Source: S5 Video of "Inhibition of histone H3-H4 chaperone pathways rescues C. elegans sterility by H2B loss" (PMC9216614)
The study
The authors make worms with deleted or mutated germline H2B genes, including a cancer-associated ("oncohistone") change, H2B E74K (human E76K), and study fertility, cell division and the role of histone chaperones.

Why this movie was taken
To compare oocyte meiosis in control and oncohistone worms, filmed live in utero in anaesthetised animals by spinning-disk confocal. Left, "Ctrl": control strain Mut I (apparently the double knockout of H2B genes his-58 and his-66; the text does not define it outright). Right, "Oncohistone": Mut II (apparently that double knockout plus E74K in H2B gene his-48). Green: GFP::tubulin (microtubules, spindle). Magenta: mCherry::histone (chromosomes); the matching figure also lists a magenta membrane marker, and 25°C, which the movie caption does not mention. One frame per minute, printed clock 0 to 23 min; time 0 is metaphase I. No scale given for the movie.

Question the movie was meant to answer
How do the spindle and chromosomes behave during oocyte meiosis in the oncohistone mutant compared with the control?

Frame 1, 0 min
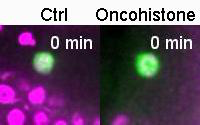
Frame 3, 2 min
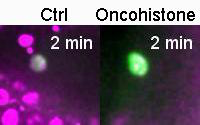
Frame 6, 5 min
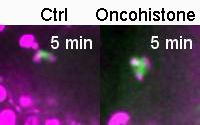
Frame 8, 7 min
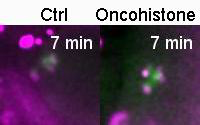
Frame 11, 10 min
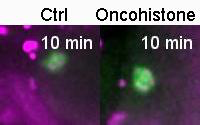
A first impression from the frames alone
Anaphase I chromosomes leave in three directions around a shared microtubule core. Frames show three separate histone clumps surrounding one GFP::tubulin core from 5 to 7 min, while the control has two masses flanking one bridge. The clumps last three frames, move modestly apart and hold roughly similar histone signal. Known: C. elegans oocyte spindles lack centrosomes, so bipolarity depends on motors and chromosome-based organisation, and anaphase midzone microtubules help push chromosomes apart. Inference: weakened H2B-H4 contacts may alter chromosome compaction or the recruitment of spindle and midzone proteins, giving a tripolar spindle or a branched midzone. A spindle that was bipolar at metaphase and branched only in anaphase would be a different and less expected defect. A tilted two-way division remains possible.

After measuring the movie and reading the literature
Oncohistone egg chromosomes split into three clumps
In one worm egg carrying a cancer-type histone change (1 of 1 filmed), the first meiotic division briefly shows three chromosome clumps around one bundle of microtubules instead of two, perhaps because one side of an ordinary two-way division comes apart.

First, what cannot be tested: there is one Mut II oocyte on film, no pole marker and no z-stack. Nothing here can be assigned to the mutation as a group effect.

A worm oocyte should divide its chromosomes into two sets at anaphase I, one for the polar body and one kept. In this oocyte (1 of 1), three clumps surround one tubulin core. This is real: they are present in both magenta channels, and in frames 7 and 8 they are 15-20 pixels apart with deep gaps. Frame 6 is still partly joined. A stricter detector gives three masses only in frames 7-8, and two at anaphase II of the same oocyte. Repeated frames and stage movement do not explain it. By eye, the control shows two masses; the detector failed there.

What the clumps mean is less clear. The best clue is Fig 5E, whose Mut II row appears to be this oocyte. At 4 min it shows two stacked blobs toward the cortex facing one continuous bar. The blobs then drift apart. That favours a two-way division whose cortical set comes apart.

Three measurements go against this. The inner mass holds only 53-61% of the histone of the two cortical clumps together, where parity is expected. The tubulin gives no stable two-way axis. The H2B triple knockout, whose cortical set looks fragmented, does not resolve into three masses when measured. A true three-way division therefore stays possible, as does an optical section through a tilted ring; Methods mention no z-stack.

Afterwards one clump is set apart as the polar body, while the lower cortical clump appears to merge with the re-forming spindle in frame 9. If so, the division was uneven, but polar body histone content gave an answer that changed with the method.

The paper says these embryos completed meiosis I and draws a normal anaphase I; its figure skips 5-7 min. Three chromosome sets at oocyte anaphase I are known in zyg-9 and tac-1 mutants with tripolar spindles, and more than two masses in klp-18 backgrounds. Limited searches found none tied to a histone mutation. What is left as new is that picture in one H2B E74K oocyte. Cause and mechanism are untested. Pole-marked z-stacks of many Mut II and Mut I oocytes would settle it.

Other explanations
A) Viewing geometry (about 25%): a normal or splayed ring-like set, tilted and cut by one plane, so its near side reads as two blobs. For: Methods mention no z-stack or projection, the spindle is moving, and the sides differ in shape. Against: about 4 um gap with no histone in it for two frames, growing with time. B) True three-way division from three poles or a branched midzone (about 25%). For: near-equal masses, nearly equilateral layout, tubulin reaching each mass, no parity between sides. Against: the 4 min panel looks two-sided, frames 1-4 show one rounded or oval spindle with no third pole visible (poles unmarked), and only one clump leaves the spindle. C) Display, compression or bleed-through (about 2%): peaks are in both magenta channels, and tubulin-only pixels show little red above background.

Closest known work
Nearest: PMC9851561 (opened at passages): zyg-9 and tac-1 oocytes form tripolar spindles and separate chromosomes into three sets, about one third of temperature-sensitive and about half of RNAi oocytes, roughly matching failed bipolarity. Same: three sets at worm oocyte anaphase I, in utero. Different: a microtubule-regulator defect visible before anaphase. Left as new: the picture in an H2B E74K oocyte, in 1 oocyte. PMC9216614 (opened): same movie; reports dispersal at anaphase II, not three masses at anaphase I. PMC13455592 (opened at passages): 'abnormal anaphase' in klp-18ts backgrounds includes more than two masses around a dense microtubule array. PMC5614648 (opened at passages): KLP-15/16-depleted spindles reorganise at anaphase. PMC9757581 (abstract only): ZYG-9 loss splits formed poles. PMC7949156 (abstract only): H2B E76K in breast cancer cells, not meiosis.

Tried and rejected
1) Polar body histone relative to the meiosis II spindle, as a test of uneven division: about 0.25 vs 0.6-0.75 (mutant vs control) with mismatched masks, 0.14-0.18 vs 0.19-0.23 with disks, no difference after subtracting 0.4 x green. Inconclusive. 2) Tubulin principal axes: unstable. 3) Mut II spindle is larger at meiosis II (about 23.5 vs 17 px) but also at meiosis I (21.8 vs 17.8 px), so not evidence for retained chromosomes. 4) Meiosis II chromosome count in Fig 5E, about 6-8 by eye, cannot separate 6 from 8. 5) One peak detector across all movies: works in the oncohistone panel, mostly fails elsewhere, so it gives no comparison. 6) Stage jump and repeated frames excluded.

